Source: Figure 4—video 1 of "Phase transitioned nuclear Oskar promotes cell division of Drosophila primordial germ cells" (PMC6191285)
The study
The authors examine the physical properties of germ granules, protein-RNA bodies without a membrane, in Drosophila embryos. They also express the germ plasm protein Oskar in cultured cells that normally lack core germ plasm proteins, to study the granules outside the germ line.

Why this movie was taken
It is part of the description of how the granules behave in living cultured cells. Drosophila S2R+ cells were transiently transfected with the short isoform of Oskar tagged at its N-terminus with mCherry (Short mCherry:Osk). The single grey-scale channel shows mCherry fluorescence, so brightness reports the amount of tagged Oskar; the caption calls the labelled bodies nuclear germ granules. No other marker is shown, so the nuclear boundary is not labelled. Live laser scanning confocal imaging at room temperature; the methods give single-plane or 3D imaging every minute, without saying which was used here. The printed clock runs from 0 to 20 min. One panel, no scale bar.

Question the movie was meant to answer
How do the Oskar granules in a living cell behave over minutes, in number, size, brightness and position relative to each other?

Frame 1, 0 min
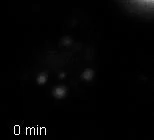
Short Oskar has condensed into several separate bodies in this S2R+ cell, with little tagged protein detectable between them, as expected when a scaffold protein partitions strongly into granules. In the fly, Short Oskar nucleates germ plasm at the posterior of the oocyte: its LOTUS domain binds the helicase Vasa, its OSK domain binds RNA, and the resulting granules concentrate mRNAs such as *nanos* that support germ cell fate. Pole cells, the germ cell precursors, also carry granules inside their nuclei. S2R+ cells normally lack the core germ plasm proteins, so bodies formed here suggest that Oskar can drive assembly without the full germ-line set, though it probably recruits RNA and other host proteins.

Three prominent granules, one much smaller one between them and a dimmer one farther off are rounded and well apart. The dim one may hold less Oskar or lie partly out of focus. The caption places them in the nucleus, but no marker shows its edge. The intense signal at the corner is probably a neighbouring cell expressing more Oskar.

The movie now tests whether these bodies stay put, exchange material, fuse, split or dissolve. Liquid-like granules should merge and round up on contact; more solid ones may touch and keep their shapes.

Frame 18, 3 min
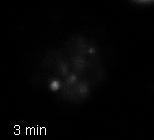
The Oskar granules stay separate as they shift. The bright granule and its small companion can be followed throughout and keep roughly the same gap, with no contact or fusion. Both are displaced in broadly the same direction, which suggests that the nucleus or whole cell is moving or turning, with smaller movements of each granule on top.

The other large bodies fade without visibly merging or splitting. The far granule first sharpened, then blurred away, which favours the earlier guess that it lay partly out of focus. The others probably left the focal plane too, although partial dissolution cannot be excluded. A small granule now sharp on the far side was preceded by a faint blur there, so it more likely came into focus than newly condensed.

Faint mCherry haze now surrounds the granules, perhaps a dilute Oskar pool in the nucleoplasm or blur from granules above and below. The remaining bright granule's gain in brightness may likewise reflect focus rather than Oskar uptake.

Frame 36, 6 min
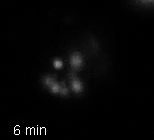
A mostly different set of Oskar granules comes into view within about a minute, most likely because the nucleus or cell rolled or shifted through the focal plane. Several bodies sharpen together, some at sites that held only faint blurs, which fits refocusing better than many new condensates nucleating at once. Their layout does not match the one at 0 min, so the first bodies are not simply returning, and dissolution of some of them stays open. The bright granule of 3 min has a counterpart almost in place at 4 min and may be the same body, now with close neighbours. The small far granule also barely moves from 3 to 5 min, so the change is probably a partial tilt rather than a complete turn.

From 4 to 6 min the granules keep a recognisable arrangement around a dark centre, perhaps an Oskar-poor region such as the nucleolus, though nothing marks it. Three neighbours lie almost edge to edge, yet they do not round up into one body over two minutes. This hints at slow fusion or solid-like surfaces, unless they are stacked at different depths. By 6 min the trio blurs and overlaps while the granule opposite sharpens, again suggesting tilt. That blurring should not be read as fusion.

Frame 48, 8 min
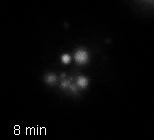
The Oskar granules remain separate bodies while their arrangement loosens and changes. The small bright granule and its larger neighbour come closer by 7 min and then keep a narrow dark gap as they move together, with no bridge between them. Because they do not appear to touch, this pair does not yet test whether they can fuse.

The crowded trio opens up: by 8 min one outer body stands clear of the others, which supports the earlier caution that their overlap at 6 min was not fusion. They probably lay at different depths, or shifted relative to each other as the nucleus tilted; the dim middle bodies cannot be matched with certainty.

The large granule and the one below it sharpen while those middle bodies fade, so refocusing explains the brightness better than Oskar passing between granules. Most bodies drift the same way, suggesting shared nuclear or cell movement. The central gap narrows, so the arrangement around it is not rigid, which weakens the nucleolus guess.

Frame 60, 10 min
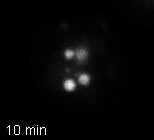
Two of the Oskar granules may have fused here, the first candidate so far. The dim middle bodies give way by 9 min to a single oval granule, which is round and brighter by 10 min. Merging followed by rounding is what a liquid-like condensate does as surface tension minimises its area. But the contact itself is not seen, and one granule rising into focus could look similar. The neighbour beside it also sharpens while the large granule on the opposite side fades, which points to continued tilt of the nucleus or cell and makes the brightness gain poor evidence for Oskar uptake.

The outer body that stood clear at 8 min is reduced to haze by 9 min. It probably left the focal plane, though joining the new granule or dissolving cannot be excluded.

The small granule and its large neighbour draw closer, and weak signal now fills most of their gap. They remain two distinct bodies, and blur from the defocusing large one could account for the apparent contact.

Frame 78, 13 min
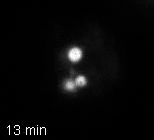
The small Oskar granule and its large neighbour go from nearly touching to a single visible body, a second fusion candidate but not a proven one. They abut by 11 min, the small one is only a dim shoulder by 12 min, and a smooth, round, bright granule remains at 13 min. Liquid-like coalescence and rounding would give this result, and the signal around the pair at 11 min is about the same as around the single body at 13 min. However, the shoulder fades and blurs rather than sharing the large granule's brightness through a widening neck, and faint haze remains beside it. A faint spot at the edge of the cell also disappears between 12 and 13 min, which suggests that the focal plane shifted just then and may have lost the small granule too. Absorbing it would widen the large granule only slightly, so size cannot decide.

The large granule's return to sharpness supports the view that it dimmed through defocus at 10 min. The opposite pair closes its gap and touches or overlaps by 13 min, yet stays two bodies. A darker, off-centre spot inside one of them at 12 and 13 min might be an Oskar-poor core, since the same protein forms ring-like granules in a companion recording of S2R+ cells, but it is shallow and noise could mimic it.

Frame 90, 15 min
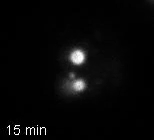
The two touching Oskar granules now look like one, but the frames favour loss of focus over fusion. They overlap more at 14 min, then by 15 min one has spread into a broad, dim haze beside its sharp, round partner. In a completed merger that haze should have been drawn into the rounded body, so the faded granule probably moved out of the focal plane and partly behind the other. The survivor looks slightly larger, which leaves partial transfer of Oskar possible.

A small granule sharpens between this pair and the large granule, where a faint streak was already present. It therefore probably rose into focus rather than newly condensed or budded off. It cannot be matched to the small body lost earlier beside the large granule, so that fusion candidate stays unresolved.

The large granule remains round and nearly unchanged in size. The dark spot noted at 13 min does not persist clearly, which weakens the hollow-core guess.

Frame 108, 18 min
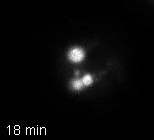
The paired Oskar granules have most likely not fused. The body that had faded to haze at 15 min brightens steadily beside its partner and by 17 min is again a distinct granule, as expected if it had moved out of focus. Dissolving and recondensing at the same place is a less likely alternative, because the haze never disappeared. Its partner is now more compact, so its slightly larger look at 15 min no longer supports Oskar transfer.

The two appear joined at 17 min, but by 18 min a shallow waist separates them, and the pair has turned relative to the large granule. Since about 13 min their centres have stayed roughly one granule width apart. A low-viscosity liquid pair of this size would be expected to round up quickly after true contact. The lasting side-by-side state suggests slow coalescence or gel-like surfaces, unless a thin gap or depth difference keeps them apart.

The small granule blurs but remains separate. The large one looks broader and dimmer by 18 min, more likely from defocus than growth, as the nucleus or cell probably keeps tilting.

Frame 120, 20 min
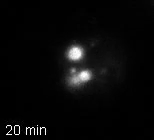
The Oskar granules end the movie as separate bodies, and the paired granules still have not merged. One of the pair fades toward broad haze over these two minutes while its partner stays bright and round, a milder version of the change at 15 min that later reversed. Defocus is again the best reading, although this time no later frame can confirm it. The partner keeps the same width and does not brighten, so nothing here indicates Oskar passing into it.

The small granule sharpens into a distinct spot, and the large one regains a bright core without clear growth, supporting the view that it was defocused at 18 min. All drift the same way, but the pair moves farther and closes some of its gap to the large granule, so individual motion or tilt adds to a shared nuclear or cell movement.

Over 20 min, Oskar bodies persist, stay rounded and move relative to each other. Fusion remains possible at 10 and 13 min but unproven; prolonged apposition without rounding suggests slow coalescence, if the granules truly touch.

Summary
Short Oskar, a scaffold protein that nucleates germ granules, condenses in this S2R+ cell into rounded bodies with little mCherry between them. These cells express neither Oskar nor Vasa, and tagged Short Oskar forms nuclear speckles in them in other work (PMC5458760), so Oskar does not need the full germ-line set, though it probably recruits host RNA and proteins. At 0 min about five bodies lie well apart. By 3 min several leave focus, and from 4 to 6 min a different, crowded group is in view, most likely because the nucleus or cell tilts. By 10 min four main granules form two pairs, one granule perhaps the product of fusion at 8–10 min. From 10 to 13 min a small granule joins or passes out of view beside its large neighbour, leaving one round, bright body. The opposite pair touches or overlaps from about 13 min, fades and returns, and remains two bodies at 20 min. Granules thus persist, move relative to each other and stay round, with coalescence plausible at most once or twice.

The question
The movie answers partly. The granules persist for minutes and rearrange (0, 6, 10 and 20 min). Fewer are visible later, and the large one is brighter, but focus changes prevent reliable counts or estimates of Oskar uptake. Two events could be fusions. At 9 min a granule is about 1.3 times longer than wide, and it is round at 10 min. Between 11 and 13 min a small granule disappears into its large neighbour without loss of their combined signal, and it never visibly returns. No widening neck was seen, and a focal shift at 12–13 min keeps the second event open. The other pair stays distinct (13–20 min), so contact, if real, does not guarantee rapid fusion. This agrees with the caption of a companion recording, which states that not all such granules fuse.

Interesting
1. The two pairs may differ: one possibly merges within minutes, while the other stays side by side for about seven. Granules could differ in viscosity, age or RNA content, or never truly touch. Confidence is low. Fast 3D imaging with FRAP on each granule would test this.

2. The tiny granule persists near much larger ones from 15 to 20 min, and probably from 10, without obvious shrinkage. Slow exchange is an unlikely reason: in a companion FRAP recording, a bleached granule of the same protein rose from about a fifth to nearly half of its unbleached neighbours' brightness within a minute. Low surface tension, or too short a time for ripening, may explain the persistence better. Confidence is low to moderate. Volume tracking in 3D with photoconversion of one granule would test it.

3. Labelled signal in this cell rises about fourfold over 20 min, while the presumed neighbouring cell has already lost most of its signal by 3 min, so the two changes do not run in parallel. One granule of the lasting pair is about a quarter brighter at 18 than at 10 min at unchanged width. A drifting focal plane is the simplest cause, since fourfold accumulation in 20 min would be very fast, and the large granule nears the display maximum, which limits measurement. Confidence in accumulation is low. Whole-nucleus intensity from z-stacks, with and without cycloheximide and beside a nuclear reference marker, would separate them.

